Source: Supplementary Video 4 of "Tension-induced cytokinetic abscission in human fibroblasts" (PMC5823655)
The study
The authors collect mitotic cells by shake-off from hTERT-immortalised, non-transformed human BJ fibroblasts, keep them for three hours in suspension in a non-adhesive dish, then re-plate them on different surfaces and follow the end of cell division.

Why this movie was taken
It belongs to a set comparing surfaces: poly-L-lysine, soft fibronectin matrix (0.5 kPa) and stiff fibronectin matrix (64 kPa). This one should be the stiff matrix. It is a single-panel, label-free phase contrast time-lapse; there are no fluorescent markers, and rounded cells look bright. The printed clock runs from 35 (presumably seconds) to 8:36:32 (h:min:s) over 103 frames, about 5 min apart; whether zero is the moment of plating is not stated. Scale bar 20 µm.

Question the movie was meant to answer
After three hours in suspension, what do mitotic cells do on a stiff fibronectin surface, and does division finish, fail or stall over about 9 h?

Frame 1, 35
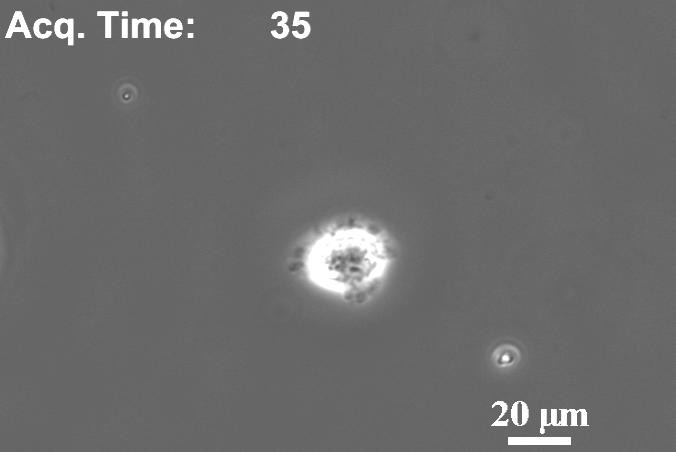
The system is a single human BJ fibroblast, non-transformed and dependent on anchorage, caught late in cell division. Normally such a cell rounds up, RhoA drives an actomyosin ring that pinches it in two, and the daughters respread while ESCRT-III cuts the microtubule-filled bridge beside the midbody. In these fibroblasts furrowing needs no anchorage, but bringing ESCRT proteins to the midbody needs integrin signals through FAK and Src, so detached cells stall as two lobes joined by a narrow bridge (PMC5058720). The midbody then dissolves as the lobes enter G1, while septins can hold the bridge, and most pairs returned to fibronectin are pulled apart by traction (PMC6702736). The experiment tests how such a cell behaves once fibronectin, probably on a stiff support, gives its integrins something to pull against.

For now the cell is still rounded, about 25 µm across and thick enough to look bright in phase contrast. Small blebs ring its edge, which suggests that cortical contractility is high and the membrane is poorly attached to the cortex in places; early dying cells can also bleb. I see no flat lamella, so spreading has not clearly begun. No furrow or pair of daughters is resolved. Two furrowed lobes overlapping in this view are the likeliest state after three hours in suspension, but the cell may also be undivided or have regressed its furrow. Its mottled centre does not show the chromosomes clearly enough to decide.

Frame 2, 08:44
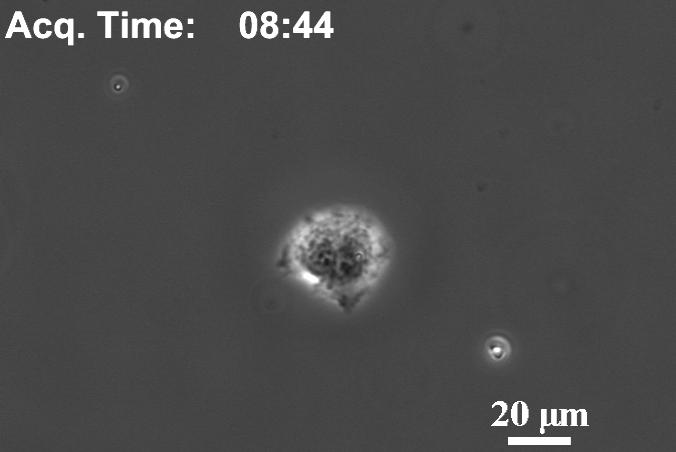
The cell has begun to attach and spread within about eight minutes, so it can still respond to the matrix after its time in suspension. Its thick, bright body has given way to a flatter, granular one, and the cytoplasm now reaches about 35 µm across, slightly beyond the earlier bleb fringe. The whole image is dimmer, but the lost halo and newly visible interior still indicate thinning. Most blebs have given way to a smoother margin, probably as integrins engage fibronectin and Rac- and Arp2/3-driven actin assembly takes over from blebbing. The straight edge between two dark, pointed corners suggests cortex held taut between anchored sites, with one segment still thick. Early death now looks less likely.

Two dark, mottled areas lie side by side with a paler strip between them. They could be the nuclear regions of two daughters pressed together behind a deep furrow, two nuclei in one cell whose furrow has regressed, or just clustered organelles. After three hours in suspension any nuclei have probably already re-formed. No furrow or bridge is visible.

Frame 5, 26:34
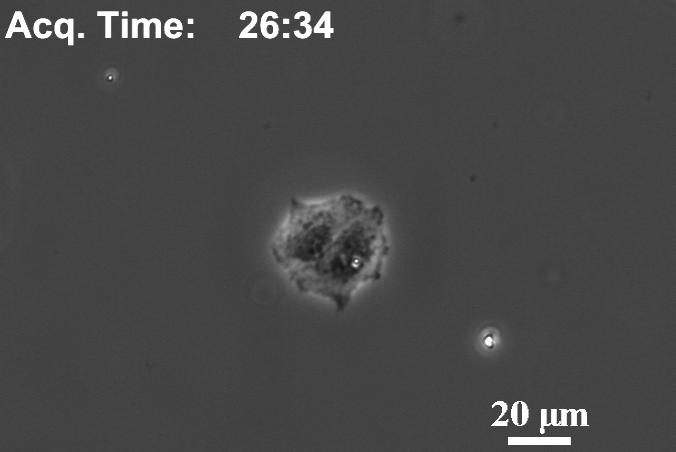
The cell is now converting loose attachment into anchored tension. It has flattened further, losing its remaining halo and thick edge segment, yet its footprint has grown only slightly, to about 37 µm. Dark, pointed corners have multiplied around the margin, with inward-curving edges between several of them. Such arcs usually form where actomyosin pulls the cortex between integrin adhesions, so the matrix is probably bearing load, though phase contrast shows neither adhesions nor force. The lower-left arc partly fills in by the end, suggesting that actin-driven protrusion continues between anchors.

The two dark, granular areas have persisted and become more distinct, with a pale strip slanting between them, which makes chance organelle clustering less likely. They are probably two nuclear regions with surrounding organelles, but no nuclear envelope or nucleoli are clear. The strip could be thin cytoplasm in a binucleate cell or the border between two closely pressed daughters. The shared outline shows no clear cleft or bridge, so separation remains unproven.

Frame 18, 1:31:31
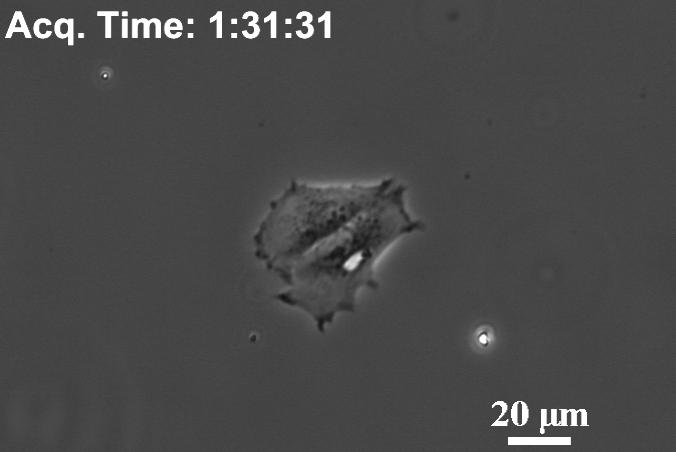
The cell has moved from anchoring to full spreading, and what looked like one body increasingly resembles two daughters spreading side by side. Over about 65 minutes the footprint widens from roughly 37 to 50 µm, and broad, smooth cytoplasm now surrounds the granular centres. This is probably actin-driven protrusion stabilised by integrin adhesions. Pointed anchors and the deeply bowed edge beside the lower granular region suggest that actomyosin tension has risen too.

The pale strip has sharpened into a long, narrow bright line by about 1:11, then become less crisp by 1:31. Near its lower-left end an indentation appears at about 0:46, fills in, and reopens more deeply by 1:31. Such a line with a notch fits two abutting cell margins better than thin cytoplasm in a binucleate cell, but a fold or incomplete furrow remains possible. The daughters, if separate, have not moved apart, and no bridge or abscission is visible.

The enlarging refractile body lies over the lower region, off the line, so it is unlikely to be the midbody; its identity is unclear.

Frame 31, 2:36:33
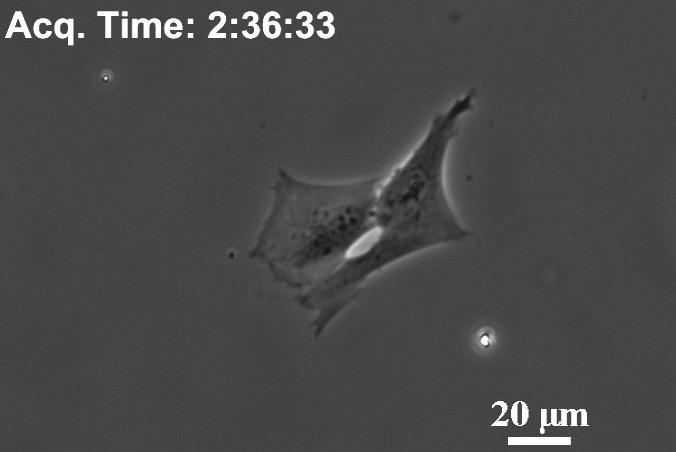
The two daughters are now pulling apart, which makes a single binucleate cell unlikely. The lower daughter polarises and stretches from about 50 to 90 µm, extending a tapered process up and to the right while a tail stays anchored below. Its nuclear region slides along the border, taking the distance between the granular centres from roughly 12 to 28 µm. It also now shows an oval outline with dark, nucleolus-like spots, fitting an interphase nucleus. Deeply bowed edges suggest that actomyosin pulls against integrin adhesions as protrusion leads migration.

The border is a crisp line at 1:41–1:51, then shortens as a smooth bright lens opens at its lower end. The lens reaches about 22 µm long and 6 µm wide by 2:21–2:26, then draws in to about 17 µm by 2:36, so opening has already paused. This is probably a fluid-filled gap between daughters, brightened by phase halo; a thick fold or vacuole is possible, but it is too large for a midbody. The earlier refractile body is separate and fades by about 2:26.

The daughters still touch, with small beads along the remaining border. These could hide a bridge, so abscission is unproven.

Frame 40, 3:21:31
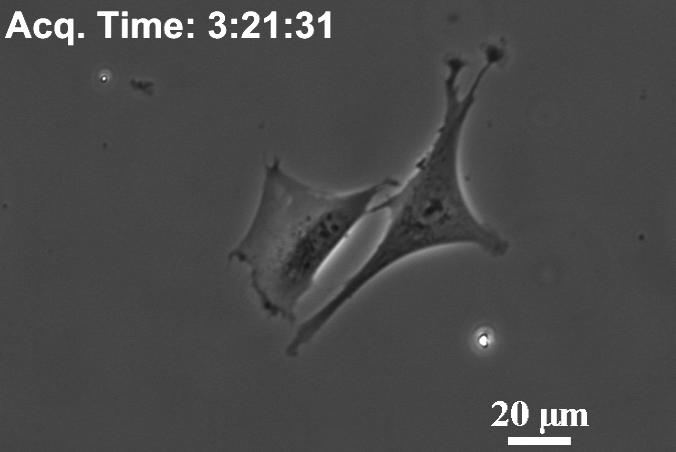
The daughters have separated along most of their border, so cytokinesis is nearly complete in shape, though a physical link remains. The fluid-filled gap keeps narrowing to a slit about 3 µm wide at 2:46–2:56, reopens from 3:01, and lengthens to about 40 µm by 3:21, when its lower end seems to open to the medium. This reversible closing fits two mobile cell margins better than a vacuole. The nuclear regions are now about 38 µm apart, mostly gained after 3:06.

The right daughter supplies much of the visible stretch, reaching about 115 µm as its leading process forks, probably because two protrusions anchor separately. Its bowed edges fit actomyosin pulling between integrin adhesions. The left daughter stays broad, with its nuclear region beside the gap.

Refractile blobs at the upper contact at 2:51–2:56, probably blebs or small gaps, give way to thin, crossing strands by 3:21. These may be retraction fibres, overlapping protrusions or a remaining bridge; without a clear midbody, abscission is still unproven.

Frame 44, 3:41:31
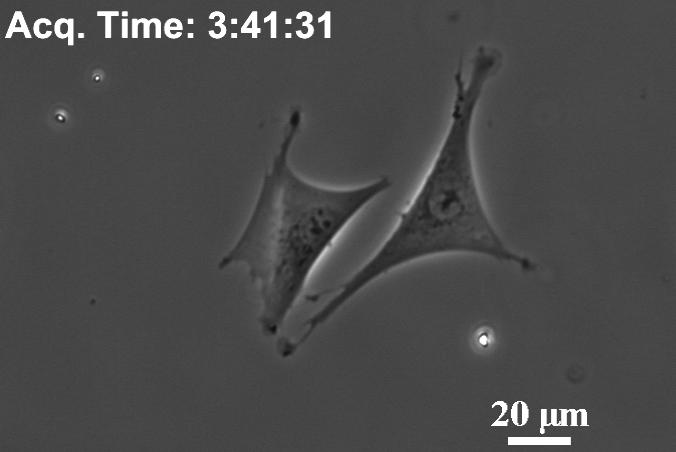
The two daughters have lost their last visible link, so division on this surface now looks complete in outline. The crossing strands thin by 3:26 and only a very faint trace, if any, spans the gap at 3:31. A small stub is left on the right daughter and shrinks to a knob by 3:41. Such recoil fits a bridge that was pulled until it broke, a bridge cut at a midbody, or a snapped retraction fibre. In BJ pairs replated after three hours in suspension, a bridge without a midbody is eventually broken by tension (PMC6702736), so rupture by the daughters' own traction is the likeliest. I see no midbody, but phase contrast cannot exclude one, and a submicron thread could still persist.

Each daughter now behaves as an independent fibroblast. The left one narrows and sends a process about 15 µm upward, and its nucleus shows several nucleoli, as expected after nuclear re-formation. In the right daughter, one branch of the fork thins while the other broadens, so one protrusion is probably winning as the other loses adhesion. Its tail also thins and sends a small side process toward its sister. The nuclei stay roughly 40 µm apart, so losing the link brought no sudden separation, probably because both cells remain anchored.

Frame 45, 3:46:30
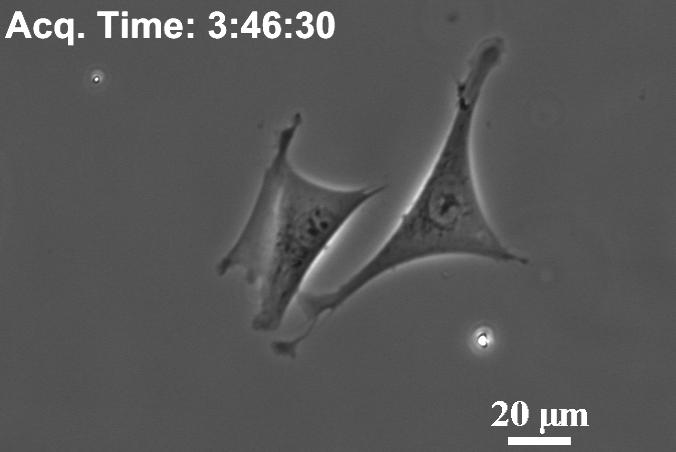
The daughters remain separate and are redistributing their protrusions, the right one most visibly. In five minutes its tail's thin side process becomes a sheet about 10 µm wide, as cytoplasm fills the angle between the process and the tail. This is probably Rac- and Arp2/3-driven actin growing between two adhesion sites. Beyond the sheet, the old tail narrows to a thread ending in an anchored foot, so that end is not letting go cleanly.

At the opposite end, the weaker fork branch collapses into a dark clump while the stronger one broadens and advances about 4 µm, supporting the earlier reading that one protrusion was winning. The left daughter's corner facing its sister tapers to a fine point, probably as it retracts.

The new sheet nearly touches the left daughter, but this looks like fresh protrusion, not a returning bridge. The nuclei stay about 40 µm apart, and no strand is visible across the open gap.

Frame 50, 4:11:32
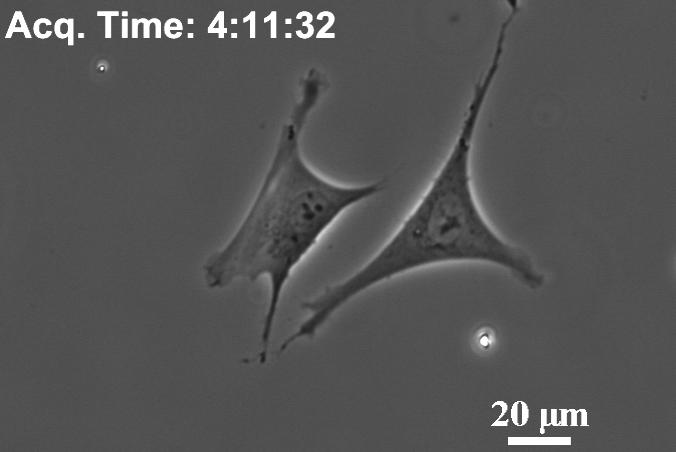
The daughters stay separate cells and keep spreading outward, but their bodies barely move: the nuclei remain about 42 µm apart. The right daughter's leading process advances at least 14 µm and leaves the field while thinning from roughly 6 to 2 µm. Its tip is therefore probably pulling forward on new adhesions faster than cytoplasm follows. Its lower-right corner broadens, adding a competing anchor that may hold the nucleus in place.

The sheet beside its tail collapses by 3:51, so that protrusion did not stabilise. The two tail tips touch or overlap from 3:51 to 4:01, then part by 4:06. This looks like a brief encounter between separate cells and gives no sign of a returning bridge.

The left daughter extends its upper process about 15 µm while its lower end narrows to a thin tail, probably by cortical contraction against a remaining adhesion. The bright ridge along its body fades by 4:06, fitting a flattening cell, and its nucleoli stand out clearly.

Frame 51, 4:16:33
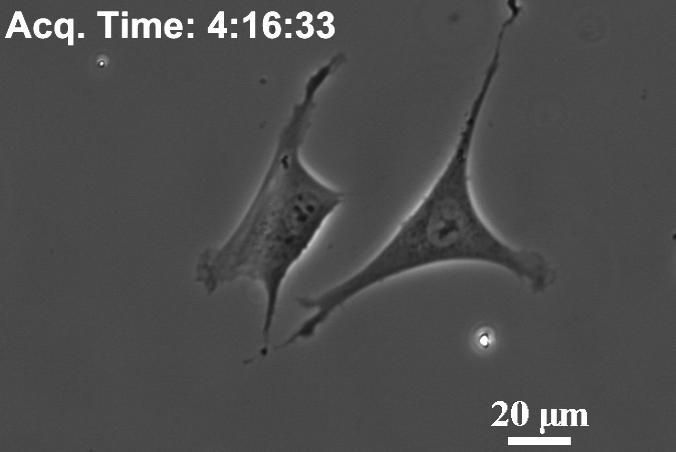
The left daughter is releasing its hold on the side facing its sister and polarising along its long axis. The pointed corner there pulls back about 13 µm in five minutes, leaving a short, blunt tip, while the upper process advances about 10 µm and bends up and to the right. This supports the earlier guess that the corner was retracting. Probably its adhesions disassembled and actomyosin drew the cortex in, while actin assembly drove the other end forward. The right daughter's facing edge does not recoil or deform, so the retraction gives no sign of a thread still mechanically joining the pair.

The right daughter's lower-right corner spreads into a ruffled fan, about 4 µm further out, strengthening the anchor that opposes its leading process. That process stays thin, and a dark, kinked clump at the field edge may mark local retraction or slackening, but its tip is out of view. Both tails remain anchored, and the nuclei stay about 45 µm apart.

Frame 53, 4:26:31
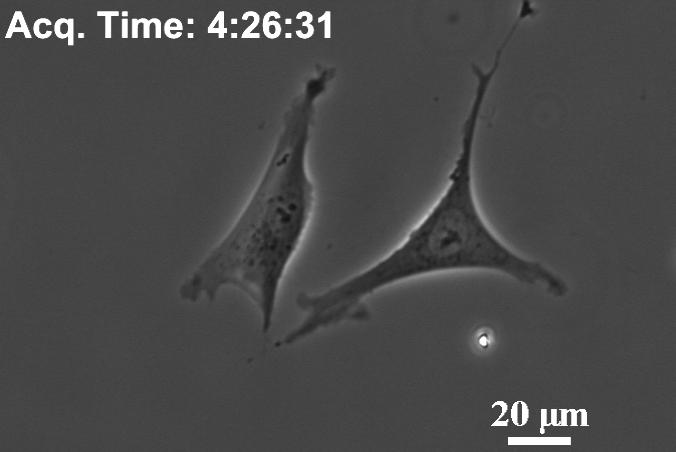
The daughters keep separating, though neither has settled on a stable front. The left daughter finishes releasing its sister-facing side: its corner withdraws another 9 µm or so into a gently rounded edge. Its tail also shortens by about 6 µm, leaving small specks that are probably membrane remnants on the matrix. As its lower-left corner advances about 5 µm, its nucleus shifts the same way, so the nuclei are now roughly 51 µm apart. Its upper process draws back slightly into a dark clump, though the cell body stays elongated along its long axis.

In the right daughter, cytoplasm withdraws from the leading process to a small fork, leaving a fine thread about 24 µm long to a dark clump. This is probably actomyosin retraction against a remaining adhesion. Its lower-right fan narrows to a point, while a new flap grows outward from the tail, suggesting that actin assembly is shifting there. No link between the sisters reappears.

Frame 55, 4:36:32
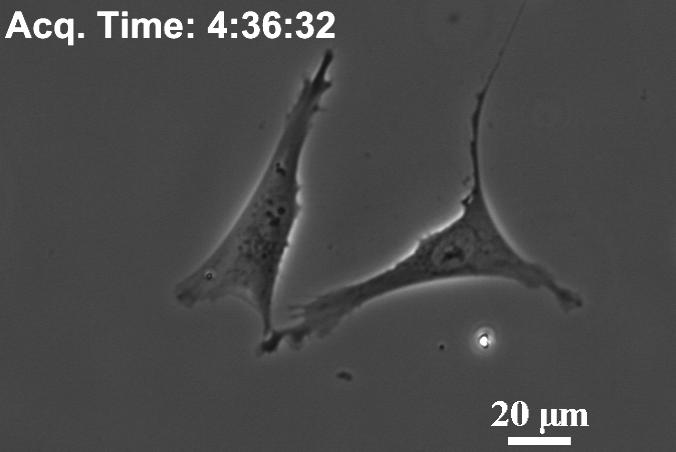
The right daughter is shifting its protrusive effort from its upper process to its tail, which now reaches its sister again. By 4:31 the tail's two branches and outward flap merge into a broad sheet, probably by actin growth between adhesions. By 4:36 that sheet is ribbed, and its clumped tip has extended about 5 µm to meet the left daughter's tail. As at 3:51–4:01, this looks like renewed contact between separate cells, because the tip grew across open space, though overlap hides the exact junction.

The upper process keeps losing cytoplasm: its fork disappears and the remaining thread lengthens to at least 30 µm. Meanwhile the lower-right corner advances about 7 µm and the nucleus shifts about 5 µm toward the lower side, so actomyosin pull is probably now balanced between the tail and that corner.

The left daughter's upper tip spreads briefly, then sends out a spike about 7 µm long, so that end is protruding again.

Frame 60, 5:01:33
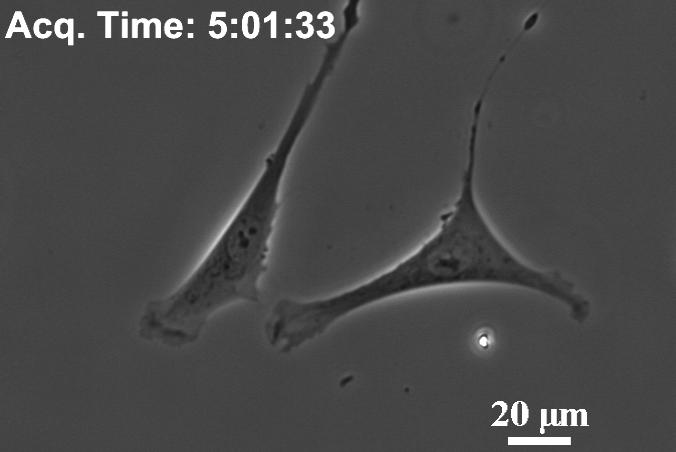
The left daughter is now pulling out in two opposite directions, with its body following the lower-left end. Its upper process thins and runs at least 18 µm further, out of the field, while the lower-left end advances about 16 µm and broadens into a ruffled fan. The nucleus shifts about 12 µm toward that fan, so the nuclei are now roughly 65 µm apart. Actin assembly probably drives both ends, with the broader front pulling harder on its adhesions.

The tail contact breaks by 4:41 and the dark clump stays with the right daughter, supporting a passing encounter between separate cells. The left daughter's tail then retracts about 11 µm. The right daughter's clump stretches into a spike, thins to a thread by 4:51 and is replaced by a fan by 5:01, close to its sister but not visibly joined.

The right daughter's upper process seems to be letting go: a dark swelling on its beaded thread enters the field and moves about 6 µm toward the body, probably as distal adhesions slip or release.

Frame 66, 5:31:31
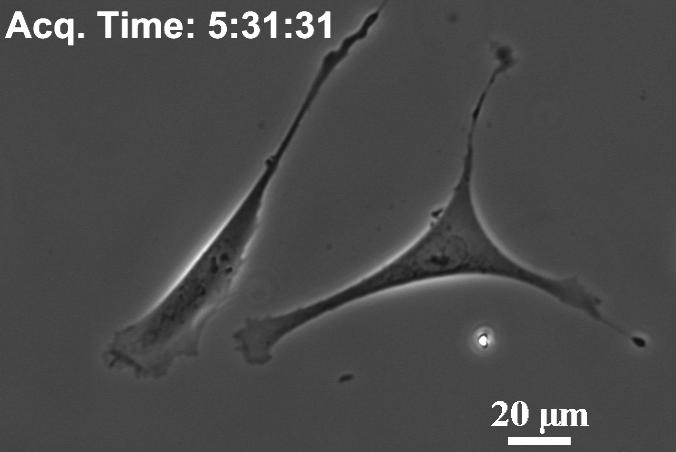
The left daughter now has a dominant front. Its lower-left end advances about 14 µm and becomes a thin lamella nearly 30 µm wide as actin assembly probably fills the arc between its two lower corners. The nucleus follows by about 10 µm, putting the nuclei about 72 µm apart. The shaft of its upper process narrows by roughly half; the blunt end is visible by 5:11, then extends again as a beaded thread toward the field edge. It is increasingly a trailing process, though not a released one.

The right daughter still pulls three ways. Its tail fan moves about 11 µm toward its sister without visibly joining it. Its upper thread shortens until about 5:21 as cytoplasm refills the shaft, then the clump re-spreads as a small fan, so the earlier release was only partial. Its lower-right spike reaches roughly 25 µm by 5:26, then recoils slightly as a clump on a thread, probably because protrusion outran stable adhesion. These opposing anchors may explain why its nucleus barely moves.

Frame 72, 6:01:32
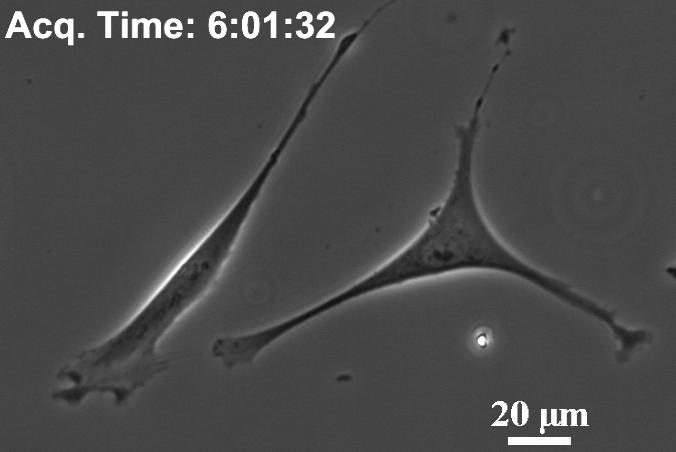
The left daughter is now migrating as a polarised fibroblast, but its front outruns its body. The lower-left edge advances about 20 µm while the nucleus follows by about 8 µm, putting the nuclei roughly 79 µm apart. The dark folds building along that edge are probably actin ruffles, with weaker adhesion beneath them. The lamella's sister-facing side withdraws and leaves fine spikes, probably retraction fibres, as actomyosin narrows the body. Behind, the upper process thins to a thread beyond a dark swelling that slides toward the body, so its rear is draining but not released.

The right daughter remains in a three-way pull, with its nucleus nearly still. Cytoplasm refills its upper process by about 18 µm along the old thread, and its lower-right thread fills into a fan that reaches out about 10 µm by 5:51, recoils, then forks. The tail fan advances about 7 µm but narrows. It stays more than 10 µm from its sister; only a hair-thin fibre from her lamella, faint at 6:01, points toward it without clearly reaching it.

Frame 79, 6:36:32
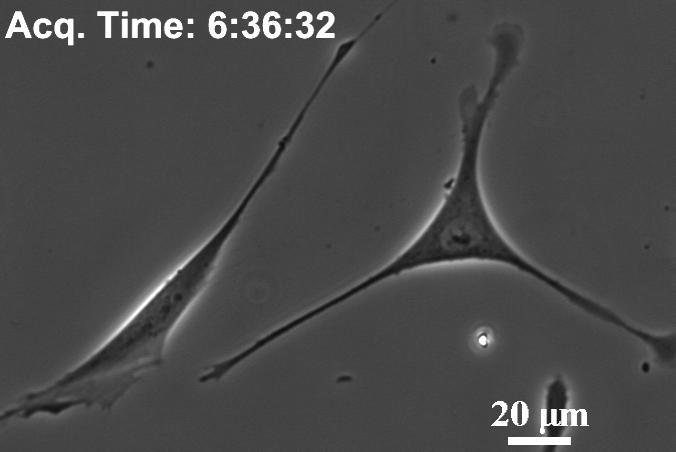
The daughters keep moving apart as independent cells, their nuclei now about 92 µm from each other. The left daughter remains polarised: its lower-left front leaves the field after at least 17 µm, and its nucleus now follows by about 12 µm, so the body is catching up. The lamella tapers into a leading spike with ragged, probably retracting edges. At 6:16–6:21 a hair-thin fibre, probably left by that retreat, seems to span most of the gap to the sister's tail, then fades by 6:31. The rear stays a taut thread, and the large swelling stops sliding, so that end still holds.

The right daughter shifts its balance upward. Cytoplasm refills the old thread slowly, then reaches the distal clump by 6:31 and spreads into a fan, about 34 µm beyond its starting edge. The nucleus moves about 6 µm the same way, while the tail thins but still creeps about 9 µm. At the lower right, the clump is strung out on a thread by 6:11, rounds up, and is apparently shed, at least in part, as a dark fragment from 6:16–6:21, before a new fan grows beside it. Probably contraction broke the thread where distal adhesion held, and actin assembly rebuilt the front.

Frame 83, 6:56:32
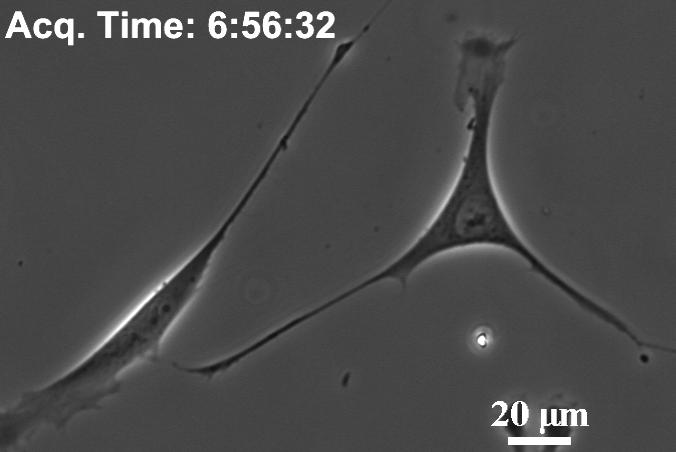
The right daughter rebuilds its upper end as its main front while its lower-right end loses ground, so the three-way pull is tipping upward. The distal fan collapses into a clump by 6:41 and hangs on a thread by 6:46, while the shorter branch behind it spreads. By 6:51 this new sheet covers the thread's path, and by 6:56 it is about 17 µm wide with a dark, probably ruffling edge. The front regains the old fan's approximate reach without passing it: probably contraction outpaced adhesion at the tip, then actin refilled from behind.

The lower-right fan drains to a thread by 6:46, so that end has weakened but may still hold out of view. The nucleus moves about 7 µm upward. The tail tip creeps about 9 µm, to within roughly 7 µm of its sister without joining her.

The left daughter's ragged leading spike refills into a broad lamella, and its nucleus follows by about 5 µm against a still-anchored rear thread. The nuclei are now roughly 104 µm apart.

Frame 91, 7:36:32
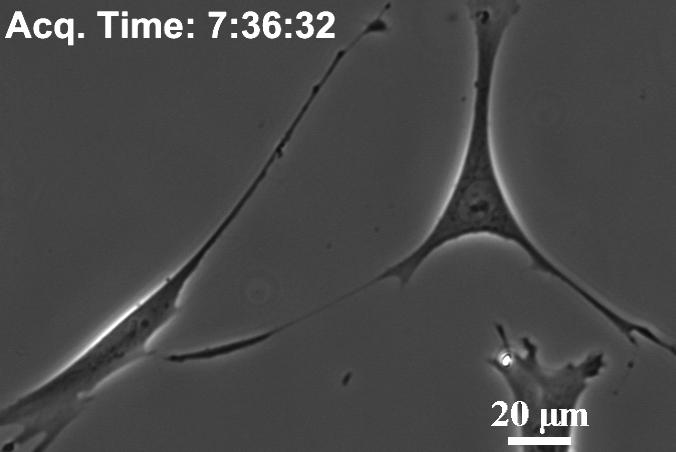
The right daughter is reinforcing two of its three ends and draining the third. Its upper sheet advances at least 12 µm, out of the field, and the nucleus follows by about 5 µm, mostly after 7:21. At the lower right, cytoplasm refills the thread by 7:11 and a persistent fork forms, so that end held and the loss noted earlier was temporary. The tail's fine tip meanwhile curls up against its sister's edge at 7:06–7:11. Between 7:11 and 7:16 the tail's middle thins abruptly to a thread, stranding a thick segment about 36 µm long, and the curled tip withdraws. Probably contraction toward the body drained the shaft while distal adhesions held. The segment still nearly meets a small spike from its sister; this is a regrown tail, not a surviving bridge.

The left daughter moves on with a front split into lobes and a beaded, still-attached rear, putting the nuclei about 113 µm apart.

Another cell, whose leading processes had only just shown at the lower edge, now advances with forked protrusions. It contacts a refractile particle by 7:31 and drags it about 8 µm toward its body by 7:36, probably by protrusion retraction or rearward actin flow.

